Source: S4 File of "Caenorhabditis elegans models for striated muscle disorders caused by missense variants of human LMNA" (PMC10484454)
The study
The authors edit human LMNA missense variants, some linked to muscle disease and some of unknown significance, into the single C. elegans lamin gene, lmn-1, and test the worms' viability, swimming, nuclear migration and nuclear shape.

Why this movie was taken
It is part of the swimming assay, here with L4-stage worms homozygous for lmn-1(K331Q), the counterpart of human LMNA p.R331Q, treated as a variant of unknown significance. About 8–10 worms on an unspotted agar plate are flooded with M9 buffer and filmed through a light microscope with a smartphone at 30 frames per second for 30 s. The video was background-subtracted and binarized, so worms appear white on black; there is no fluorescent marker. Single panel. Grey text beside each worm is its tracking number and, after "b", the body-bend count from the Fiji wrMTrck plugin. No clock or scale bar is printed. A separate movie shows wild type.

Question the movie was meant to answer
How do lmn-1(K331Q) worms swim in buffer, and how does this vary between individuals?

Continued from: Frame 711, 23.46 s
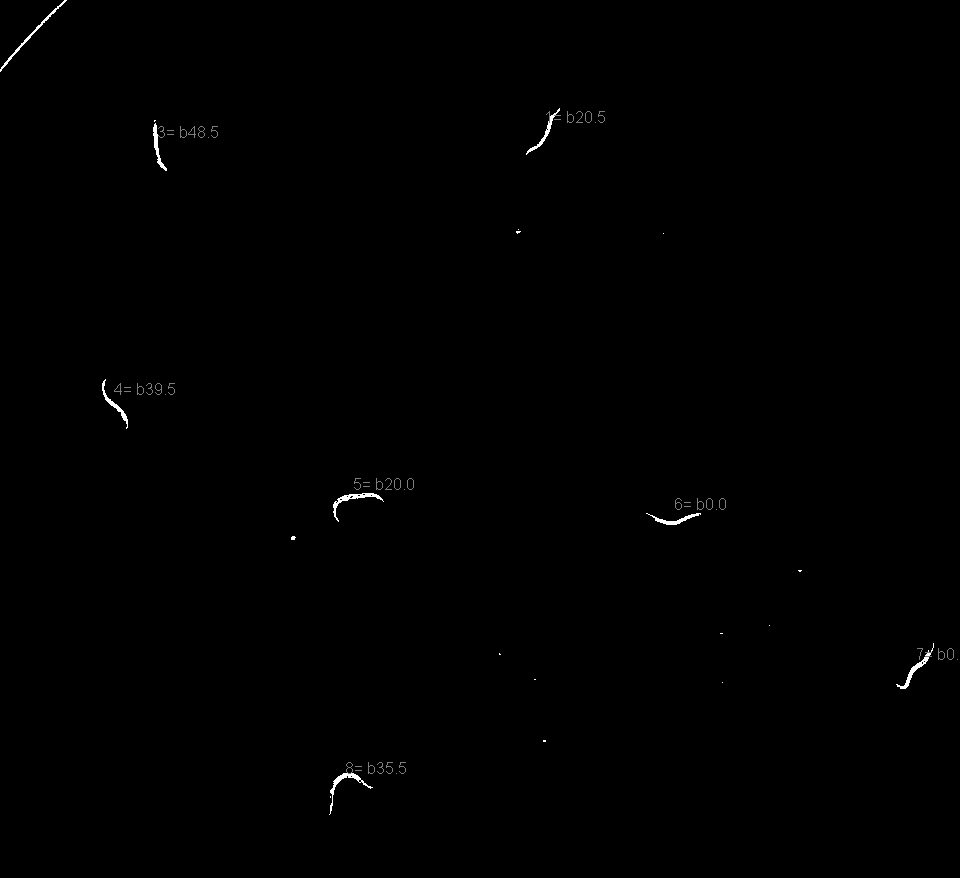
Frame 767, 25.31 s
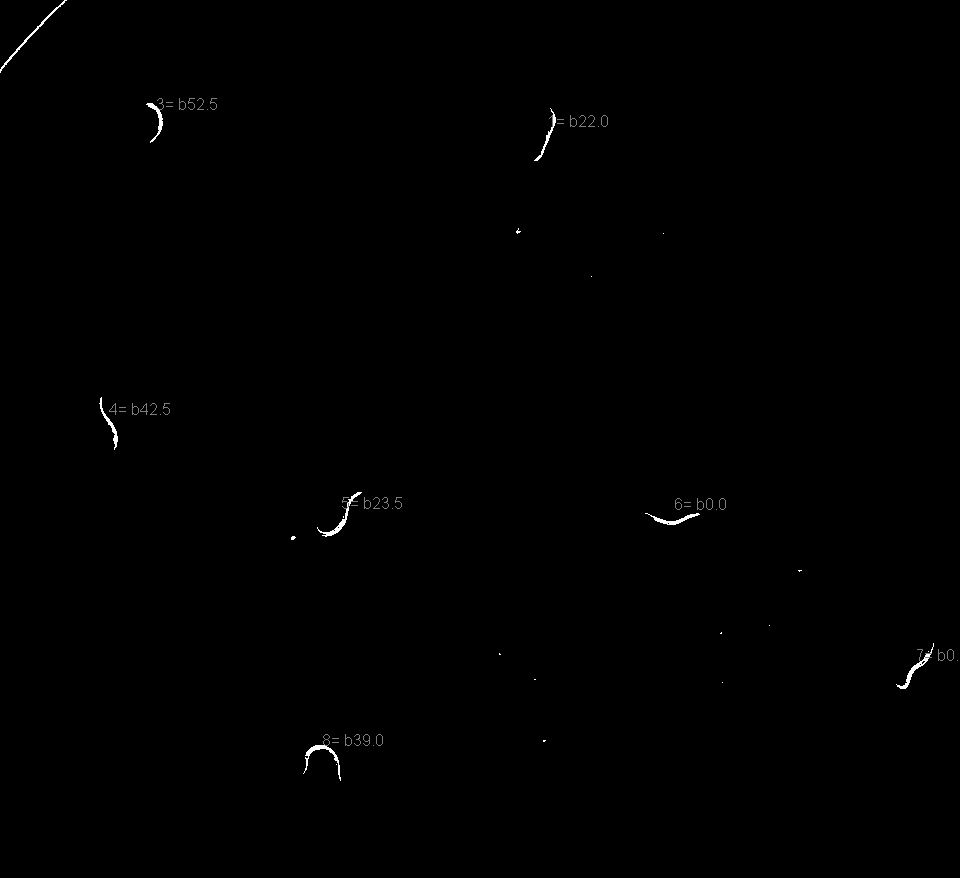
Worm 5's motor circuit leaves its slow, coiling mode and returns to fast, uninterrupted alternation. It adds 3.5 cycles in 1.85 s (1.9 per second) without closing into a coil. The same S returns from 23.76 to 24.68 s and nearly the same U from 24.38 to 25.31 s, each as its count rises by 2.0, giving a period near 0.46 s. After more than 20 s, this animal's nerve and muscle still reach full pace, so its earlier slowing was a reversible motor state rather than fatigue.

Worm 8 curls into a ring at 23.76 s but is open by 24.09 s, so it still averages 1.9.

Worm 3 keeps 2.2 per second while shallow bends give way to deep, opposite Cs at 25.01 and 25.31 s; stroke depth can probably vary without a change in tempo. Worm 4 bends deeply both ways at 1.6.

Worm 1 hooks at 24.38 s, then stays nearly straight and gains no count from 24.68 s, suggesting weak drive to both sides rather than a held bend. Worms 6 and 7 remain motionless.

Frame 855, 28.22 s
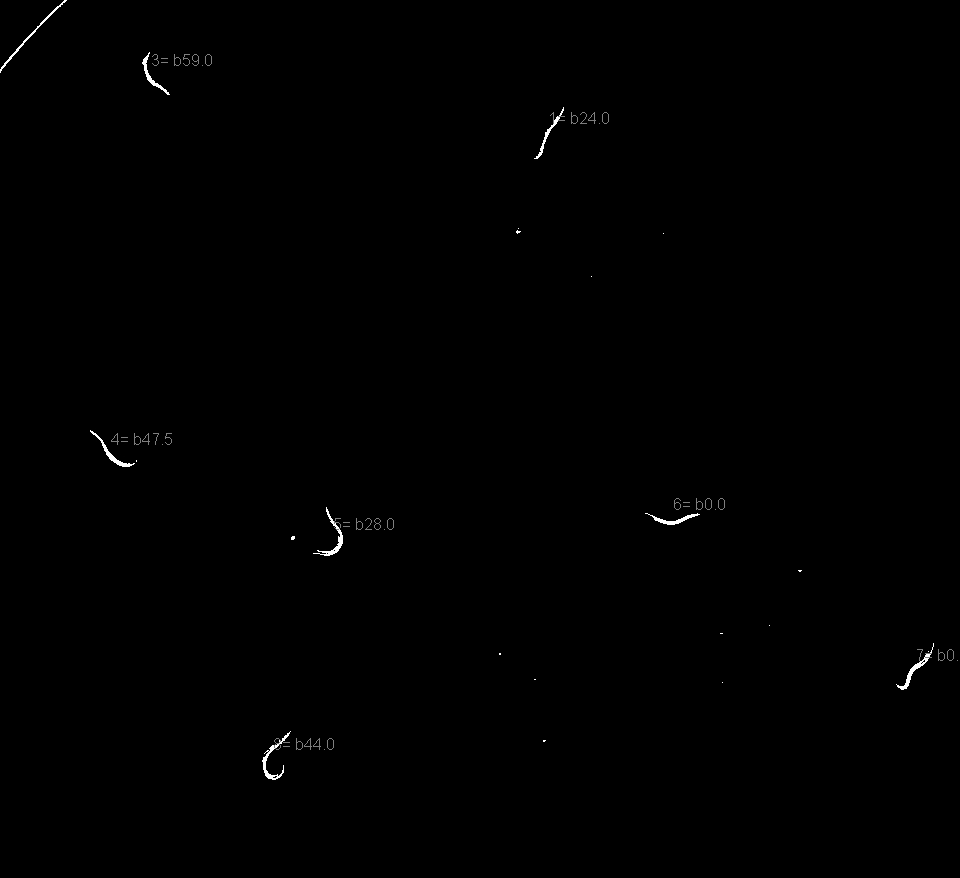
Worm 5's motor circuit speeds up within this interval. It gains only 1.5 cycles by 26.76 s, with one end hooked at 25.80 and 26.27 s, then shows similar C-bends about every 0.48 s, each with one more full count. Those repeats therefore mark the same phase of a 2-per-second rhythm, not a held bend.

Worm 1's similar end-hooks from 25.80 to 27.26 s come with no added count, so they do indicate a hold, lasting about 1.5 s. The bend is shallow compared with its earlier hooks, and the worm then nearly straightens, averaging 0.7. Prolonged one-sided drive contributes to its lag, but its strokes are also weakening.

Worms 4 and 8 run near 2.1 until 26.76 s, then drop to 1.4 as both curl. Worm 4 closes almost into a ring once, at 27.69 s; worm 8 does so near 26.85 s and again at 27.4–27.7 s, is straight by 27.95 s and is bending deeply again at 28.22 s. These are probably episodic deep turns. Worm 3 keeps 2.2 and travels nearly a body length, so it shows no late fatigue. Averaged from the start, the active worms span about 0.9 (worm 1) to 2.1 (worm 3), despite a shared genotype. Worms 6 and 7 never bend.

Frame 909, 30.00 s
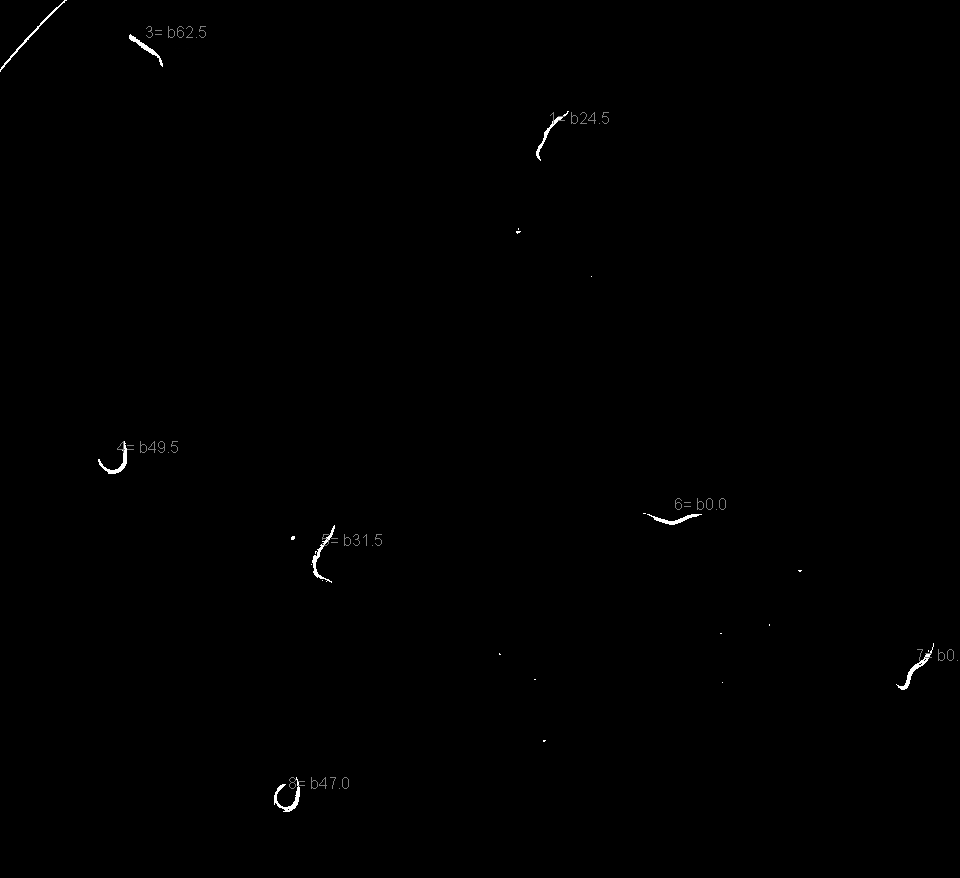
Side-switching stays fast in the strongest swimmers to the end, so 30 s of thrashing brings no general fatigue. Worms 3 and 5 each add 3.5 cycles in 1.78 s (2.0 per second). Worm 5 recovers nearly the same S, one full count later, at 28.51 and 29.11 s, again without coiling. Worm 8 alternates deep bends at 1.7 before a hook tightens almost into a ring at 30.00 s, probably another episodic turn. Worm 4 slows to about 1.3, cupping deeply to one side and less to the other.

Worm 1 gains nothing after 28.51 s, and its ends flex only slightly. It is the one swimmer that runs down: about 1.2 cycles per second over the first 10 s but 0.6 over the last 10, with ever shallower bends. Fatigue, weaker drive or a slide toward quiescence could each explain that.

Overall averages run from 0.8 (worm 1) through 1.1 (worm 5) and about 1.6 (worms 4 and 8) to 2.1 (worm 3). Worms 6 and 7 never bend, and without a touch test their state remains unknown. The wild-type movie holds a similar mix of steady swimmers, ring-curlers, one very slow worm and one nearly immobile worm, so this variability alone is not evidence of a K331Q defect.

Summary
Swimming in these L4 worms depends on motor neurons contracting dorsal and ventral body-wall muscle alternately, with the bends travelling along the body. All their nuclei carry K331Q lamin, and LMN-1 is the worm's only lamin (PMC10751582). Six of the eight worms initially tracked swam.

Worm 3 kept about 2 cycles per second for 30 s and crossed over five body lengths without visible fatigue. Worm 2, later relabelled 9 and then 10, also alternated deeply until it swam out of view after 20.81 s. Worms 4 and 8 swam fast but paused in rings or coils (worm 8 at 4.00–4.30 and 30.00 s). Worm 4's deeper side changed over several seconds.

Worm 5 coiled repeatedly, most tightly at 1.2–2.6, 16.3 and 22.8 s, and showed a slow travelling wave at 17.58–20.81 s. It then regained about 2 cycles per second from 23.76 s. Worm 1 lagged with held bends and delayed side-switching, and ran down from about 1.2 to 0.6 cycles per second as its strokes grew shallower. Worms 6 and 7 never visibly bent.

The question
The movie answers the question partly. It shows that K331Q is compatible with vigorous, sustained swimming: worm 3's count climbs from 15.0 at 7.33 s to 28.0 at 13.68 s, 40.0 at 19.16 s and 62.5 at 30.00 s.

Variation is wide. Each full count is close to one measured bend cycle, so 30 s averages are 2.1 per second for worm 3, about 1.6 for worms 4 and 8, 1.1 for worm 5, 0.8 for worm 1 and zero for worms 6 and 7. Worm 2's reset count gives no full total.

The wild-type movie shows a comparable spread. Its fastest numbered worm reaches 47 bends (1.6 or 2.0 per second, depending on whether the clip lasts 30 s or runs at 30 frames per second), others reach about 23–38, one only 4, and one counts zero while barely changing shape. K331Q swimming is therefore not visibly worse here, but two clips of about nine worms cannot settle the mean or exclude a mild effect.

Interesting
1. Worms 4, 5, 8 and 9, and worm 3 in its first 1.2 s, curl into rings or near-rings and then resume switching. At least six of nine wild-type worms do so too, and swimming C. elegans are known to stop and curl into an O or 6 (PMC4102393), so this is probably normal behaviour. Worm 5 may still be unusual: it spends about a fifth of the movie tightly curled, against at most about a tenth for any wild-type worm. My confidence in that excess is low, from one animal. Blind curl scoring in many animals, with head and dorsal–ventral side identified, would test it.

2. Worms 5 and 8 slow without coiling and later recover, suggesting reversible motor states rather than progressive fatigue. My confidence is moderate, because only two animals show this clearly. Longer recordings with midline tracking would separate oscillator period from pauses, and motor-neuron calcium imaging could find the source.

3. Worm 1 runs down, and worms 6 and 7 are motionless, beside vigorous siblings of the same genotype. This could reflect variable penetrance, stage, quiescence, injury or death. One very slow and one nearly immobile wild-type worm show that genotype is not needed to explain it, although that immobile worm still shifts its posture slowly and worms 6 and 7 do not. Touch tests, repeat swims, pharyngeal-pumping checks and imaging of muscle nuclei and sarcomeres in the same animals would help.

